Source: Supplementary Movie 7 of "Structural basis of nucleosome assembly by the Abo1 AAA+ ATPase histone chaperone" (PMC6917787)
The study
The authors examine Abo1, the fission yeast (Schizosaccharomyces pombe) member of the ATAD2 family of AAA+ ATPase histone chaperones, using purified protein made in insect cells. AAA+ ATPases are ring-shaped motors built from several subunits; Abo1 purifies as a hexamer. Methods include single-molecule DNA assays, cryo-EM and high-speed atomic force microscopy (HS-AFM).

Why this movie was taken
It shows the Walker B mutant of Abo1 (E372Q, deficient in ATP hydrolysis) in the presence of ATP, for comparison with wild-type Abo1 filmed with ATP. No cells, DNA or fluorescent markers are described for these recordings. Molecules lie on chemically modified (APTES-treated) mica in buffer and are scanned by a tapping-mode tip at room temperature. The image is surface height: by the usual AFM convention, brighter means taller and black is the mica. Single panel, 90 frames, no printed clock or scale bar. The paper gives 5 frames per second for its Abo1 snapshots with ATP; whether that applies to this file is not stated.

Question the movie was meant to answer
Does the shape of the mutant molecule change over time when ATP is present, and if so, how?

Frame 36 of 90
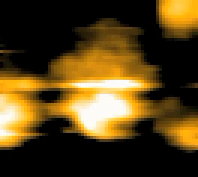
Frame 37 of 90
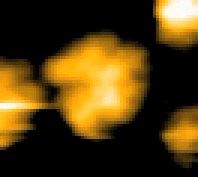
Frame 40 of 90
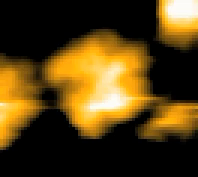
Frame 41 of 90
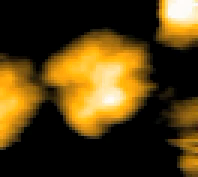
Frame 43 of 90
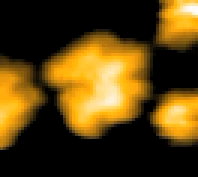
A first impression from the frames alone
One subunit lobe drops across a single disturbed scan and never returns. Seen: six lobes through frame 35, an image disturbance shared with separate molecules in frame 36, then five lobes from frame 37 to 90, with the lost lobe still at roughly half its former displayed height. Known: Abo1 is asymmetric with ATP in cryo-EM, and E372Q should bind ATP but barely hydrolyse it. Inference: the ring may have been primed by bound ATP and tipped over by a mechanical knock, then stayed locked because hydrolysis could not reset it. That would make the opening force-sensitive as well as nucleotide-sensitive. Tip damage would look the same.

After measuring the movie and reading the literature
Mutant ring loses one lobe, already published
One hydrolysis-dead ring-shaped histone chaperone goes from six visible lobes to five during a badly disturbed scan and stays that way for the 54 frames left; the paper already shows this event, and whether the disturbance caused it cannot be told from one ring.

The cause of this event could not be tested: there is one mutant ring, no film at other tapping forces, none of the mutant without ATP, and heights below the display floor are clipped.

The observation itself holds. Abo1 is a six-bladed ring. In this mutant, which binds ATP but scarcely splits it, the lower-left lobe reads 463 +/- 24 display units through frame 35 and 279 +/- 45 from frame 37 to 90, never re-entering its former range. The other five lobes, edge sharpness and the rest of the outline barely change. Frame 36 is the roughest of 90 scans, and separate molecules are distorted in it. "Half the displayed height" is about 1 nm at the lobe body by inference, because the published colour bar is black up to roughly 5.5 nm.

The event is published. Supplementary Fig. 16b shows this molecule before and after; at 5 frames per second the disturbed scan falls between its panels. The text calls such rings stuck in the spiral, and the later ATAD2 paper says Abo1 mutant breaks were irreversible in all observations.

The first reader's addition is a knock that tips a primed ring. In its favour, the closed mutant ring met one strong disturbance and opened in it, 1 of 1. Against it, 53 sustained wild-type openings in two movies show no preference for rough scans (p = 0.93 and 0.48); openings accompany 2 of 16 and 7 of 23 rough frames, against 74 of 418 and 60 of 249 others. A looser test was positive in one movie. Only 1 of 712 wild-type frames was as rough as frame 36, so a shock of that size is effectively untested.

Damage is a live rival. Neighbours lose height later and later scans are rougher, and the lobe sinks further. Yet wild-type lobes fall to similar display levels and 17 of 18 long drops return.

"Never returns" means 54 frames, 10.8 s at 5 Hz. Wild-type openings of 14.6 and 11.0 s closed again, and the authors' histogram has a few of 10-13.5 s among 90. Irreversibility rests on the authors' wider observations, not on this film.

Verdict: a real lobe drop, most likely the reported spiral opening (55% unrelated to the disturbance, 13% triggered by it); tip damage 22%; artefact or other 10%. What is left as new is a coincidence in one ring.

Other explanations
1. Tip damage (domain torn off or crushed in frame 36), about 22%. For: worst scan; no recovery in 54 frames; further decline; neighbours lose height later (left neighbour's lower part about 320 to about 100, upper right about 640 to 455), and 10 of 54 later frames are rough against 0 of 35 before. Against: depth is within the wild-type range where 17 of 18 long runs return; the other five lobes keep their outline. Volume below the floor is clipped, so it cannot be excluded.
2. Knock tips an ATP-primed ring open (first reader), about 13%. For: 1 of 1 strong disturbance of the closed mutant ring. Against: in wild type, sustained openings do not favour rough scans (Movie 5: n = 26, p = 0.93; Movie 6: n = 27, p = 0.48). Forward test at 1.5x median: Movie 5, opening window at 2 of 16 rough frames and 74 of 418 others; Movie 6, 7 of 23 and 60 of 249. Only 1 of 712 wild-type frames reaches frame 36's roughness, with no opening, so a shock that strong is effectively untested. Later rough mutant frames (54, 56, 80) are no test, because the ring is already open.
3. Tip-shape or feedback artefact, about 5%. Against: one lobe only, persists, edge slope unchanged.
4. Opening ring itself caused the disturbance, or other, about 5%. Against: the upper-right molecule is altered in rows that do not cross the lobe; scan direction unknown.
Separate point, lock or long opening: 54 frames is 10.8 s at 5 Hz. In each wild-type movie one run is at least that long (14.6 s and 11.0 s) and returns; Supp. Fig. 15a plots a few open dwells of about 10-13.5 s among N = 90. So such dwells are rare, which favours a lock, but this film alone cannot show "never".

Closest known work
Nearest: PMC6917787 (source, opened): same molecule, same event, same stuck-spiral reading. Left as new: only that the drop falls within the worst scan.
PMC10539301 (opened): restates that Abo1 Walker B rings break once, irreversibly in all observations; finds the same blade loss in human ATAD2 Walker B (2% reversible, about 30% with H3/H4). No force test in the passages read.
PMC7289582 (opened): commentary on random ring opening; nothing on tip force found.
PMC5984625 (opened): ClpB HS-AFM with Walker mutants; ring-to-spiral changes; argues tip effects are negligible from ATP dependence. Different protein; its AAA2 Walker B rings stay round.
PMC7496922 (opened): the HS-AFM tip can break streptavidin-biotin under gentle scanning; makes tip effects plausible, not shown for a AAA+ ring.
PMC8376356 (not opened, seen): modelled ClpB shapes.

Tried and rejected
A loose test (any lobe below 70% of its 75th percentile) linked openings to rough scans in Movie 5 (29 vs 15.9 expected, p below 0.0005) but not Movie 6 (26 vs 24.6, p = 0.42). This went against my reading; it counts one-frame dips that streaks can create, and uses a different streak measure. Requiring three closed frames before and three open after removed the effect, as did the forward test, though Movie 6 leans slightly the other way (7 of 23 vs 60 of 249).
My earlier argument that later streaked mutant frames do nothing is withdrawn: the ring was already open.
Movie 6 lobes are poorly defined (seven peaks, one dropped), so its counts are rough.
Phase correlation jumped in pixel-block steps; a brute-force search replaced it for the mutant.
A lower-left bias of openings (Movie 5, 44% at 165 deg; Supp. Fig. 16a; this movie) is not shared by Movie 6 (10% at 171 deg), and reviewers had raised unequal opening.
Volume loss was not judged because height is clipped.

